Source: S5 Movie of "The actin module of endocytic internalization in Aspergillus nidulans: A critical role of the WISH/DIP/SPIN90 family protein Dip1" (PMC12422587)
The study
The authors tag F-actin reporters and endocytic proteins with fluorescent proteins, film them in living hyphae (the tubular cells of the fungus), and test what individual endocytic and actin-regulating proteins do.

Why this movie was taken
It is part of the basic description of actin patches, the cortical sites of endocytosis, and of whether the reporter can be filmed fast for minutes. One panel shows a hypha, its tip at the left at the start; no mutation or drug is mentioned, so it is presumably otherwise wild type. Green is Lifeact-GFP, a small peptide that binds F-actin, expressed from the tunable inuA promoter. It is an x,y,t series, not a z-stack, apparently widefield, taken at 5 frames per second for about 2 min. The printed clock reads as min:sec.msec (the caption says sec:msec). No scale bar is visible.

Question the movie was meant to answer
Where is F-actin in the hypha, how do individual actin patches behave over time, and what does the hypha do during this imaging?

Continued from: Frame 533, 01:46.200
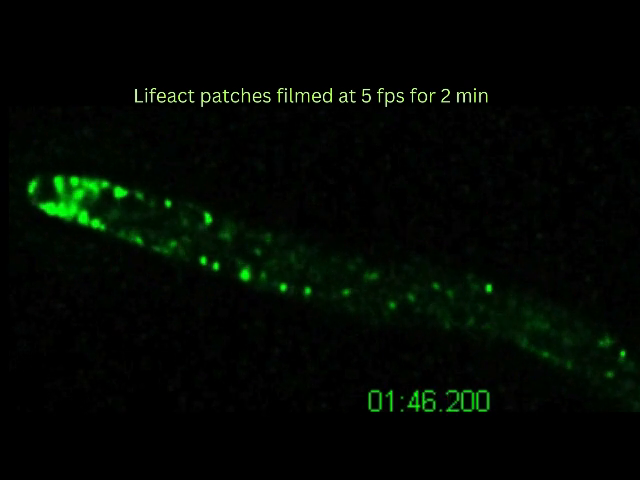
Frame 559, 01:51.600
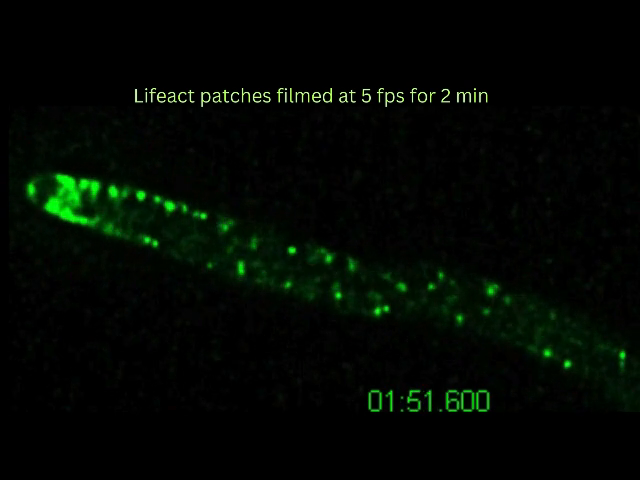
Endocytic sites behind the collar are filling in between established neighbours. On one flank, several patches hold almost fixed; a faint member of the row strengthens by about 1:49, and smaller sites brighten in the gaps by 1:51.6, turning a sparse row into a closely spaced chain. Fixed neighbours argue against patches sliding along the cortex and favour local initiation. Across from them, one site assembles by 1:47 and is joined by another at about 1:49, while an older pair further back disappears by then, a staggered exchange. The new pair then shrinks and draws together.

The collar's large front patch recedes after 1:47, so its recovery was brief. The bridge compacts from a mesh into a thick band, while one flank's rear beads blur into a tail.

The distal cortical strand resolves into two sites by 1:47 that hold to the end, weakening its cable interpretation again. Discrete shank patches multiply, though focus may contribute. The apical crescent contracts to a spot with a faint rim. The tip gains a few hundredths of the hyphal width, bringing its total advance to about four-fifths.

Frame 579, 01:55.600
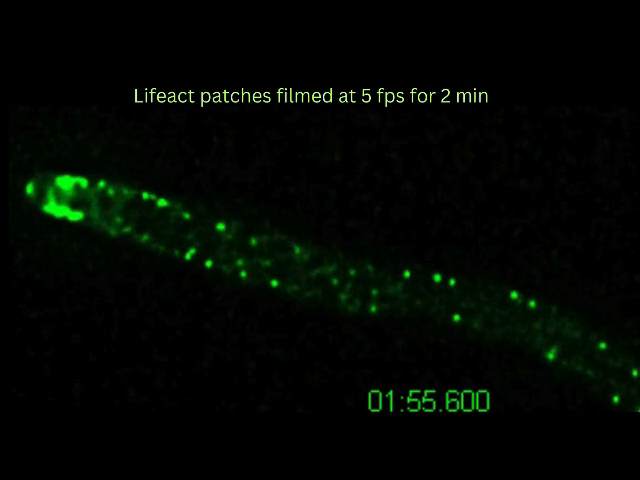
Behind the collar, the two flanks exchange activity within seconds. The closely spaced chain thins as its small gap-filling sites disappear, so that filling-in was brief. On the opposite flank, new sites assemble beside the older pair by about 1:53, briefly making an evenly spaced row. Its front members then fade, leaving little there by 1:55.6. One of them rises and falls almost in place within about 3–4 s, a short actin cycle; two rear sites outlast it, so bleaching is unlikely. In the thinned chain, two neighbours merge into one patch by 1:55, through fusion or unresolved overlap.

The collar becomes two compact flank bands. One loses its trailing tail by 1:53; the other absorbs the patch just behind it by 1:55, while the second patch there is lost. The thick bridge opens into a thin front strand, from disassembly on the upper or lower face or a focus shift.

The apical actin stays a spot, without measurable tip advance.

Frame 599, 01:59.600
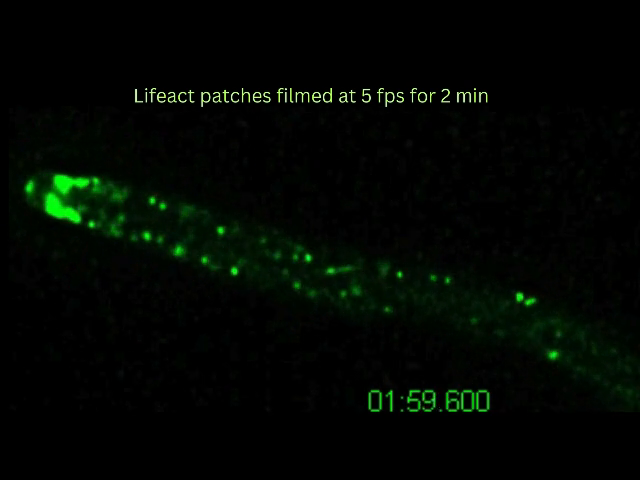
Endocytic sites reassemble on the flank that had nearly emptied behind the collar. Two brighten there by 1:57: the rear one holds to the end, while the front one gives way by 1:59 to a wispy, inward-curving trace, after roughly 2 s of bright actin. Disassembly, internalization or a neighbouring site could explain that trace. Another site appears beside the collar at about 1:58–1:59. Faint transverse strands span the hypha just behind the collar at 1:56–1:57 and then dissolve, much like the earlier short-lived second band. On the opposite flank, the patch that seemed to merge at 1:55 resolves into two by 1:57.6, favouring overlap over fusion.

The collar keeps two compact bands but its front bridge is lost by about 1:57.6. In the mid-shank, an oblique F-actin strand that is faint at 1:56 brightens, lengthens and shifts slightly away from the tip by 1:59, favouring a short moving bundle over a stretched patch. Distally, one patch blurs at 1:58–1:59 and reappears in place, so focus or reassembly can mimic turnover.

The apical spot persists without measurable tip advance in these last seconds. Through two minutes the tip has nevertheless gained about four-fifths of a hyphal width, and patches still assemble brightly beneath a lasting collar. Imaging has therefore abolished neither actin turnover nor growth, although the advance has slowed over the last half minute.

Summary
In this hypha, endocytic actin patches are short-lived, but the collar they form behind the tip persists. Arp2/3-type assembly is known at such sites from other work; here Lifeact reports only F-actin. Single sites brighten and fade almost in place, out of phase with neighbours (11–17 s, 19–23 s, about 1:53–1:55). Patches behind the collar that could be followed through an apparent rise and fall lasted a median of about 7 s, mostly 4–9 s. The collar is continually rebuilt: it splits into front and rear groups by 1:03–1:05, closes by 1:13, and incorporates sites that start ahead of it at 1:25–1:32. Cross-bands suggest that it encircles the hypha.

The tip advances through most of the movie, by about four-fifths of the hyphal width in two minutes, and the collar keeps pace close behind it while shank patches do not move along with it. The distal hypha shows no comparable shift, so this is growth rather than drift. About half a width is gained in the first minute; after about 1:30 the pace falls to roughly a third. Apical actin alternates between crescent and spot.

Thin F-actin strands also come and go in the shank. At 37–45 s one slides away from the tip, and at 71–77 s a strand drawn out of a cortical patch does the same; another lengthens to about two hyphal widths at 44 s.

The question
Where F-actin lies is answered clearly: in a subapical collar, scattered shank patches, a separate apical cap and transient shank strands (0 s, 35–45 s, 1:05, 1:59.6). Patch behaviour is answered in good part: local appearance and disappearance over several seconds is clear, but focus changes, overlap and repeated assembly blur individual lifetimes, including the few apparent ones beyond 14 s. Inward movement and vesicle release are not established without a membrane or cargo marker. What the hypha does is answered clearly: it grows during imaging and still assembles bright patches at the end, so filming for two minutes is feasible. Without a scale bar or an unilluminated control, the absolute rate and any subtle phototoxicity remain unknown. High levels of Lifeact slow actin cable dynamics in *A. nidulans* [PMC4860496], so cable behaviour here may not be native.

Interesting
1. Growth slows after about 1:30, and the collar then lies slightly nearer the apex: the middle of its bright actin moves from about one hyphal width behind the tip to about nine-tenths of that. Collar-to-apex distance correlates with growth rate in *A. nidulans* and other fungi [PMC12387980]. The slowing is clear; the collar shift is small, from one hypha, and its cause (pulsed growth, light stress) is a guess. Test: film many hyphae longer at several light doses, and compare tip speed with collar distance.

2. Some strands move away from the tip (37–45 s, 71–77 s, 1:56–1:59), like the F-actin 'worms' in the study's other movies, and some touch patches (1:28–1:30, 1:33–1:38). The motion is clear for the first two; their origin at patches and any formin role are guesses. Test: film Lifeact in formin-deficient and Arp2/3-regulator mutants and track where strands start.

3. Apical actin switches between crescent and spot over seconds, and is a spot at 1:59.6. It could reflect changing exocytic focus. The switching is clear; its function is a guess. Test: co-image Lifeact with a secretory-vesicle or exocyst marker and track growth direction.

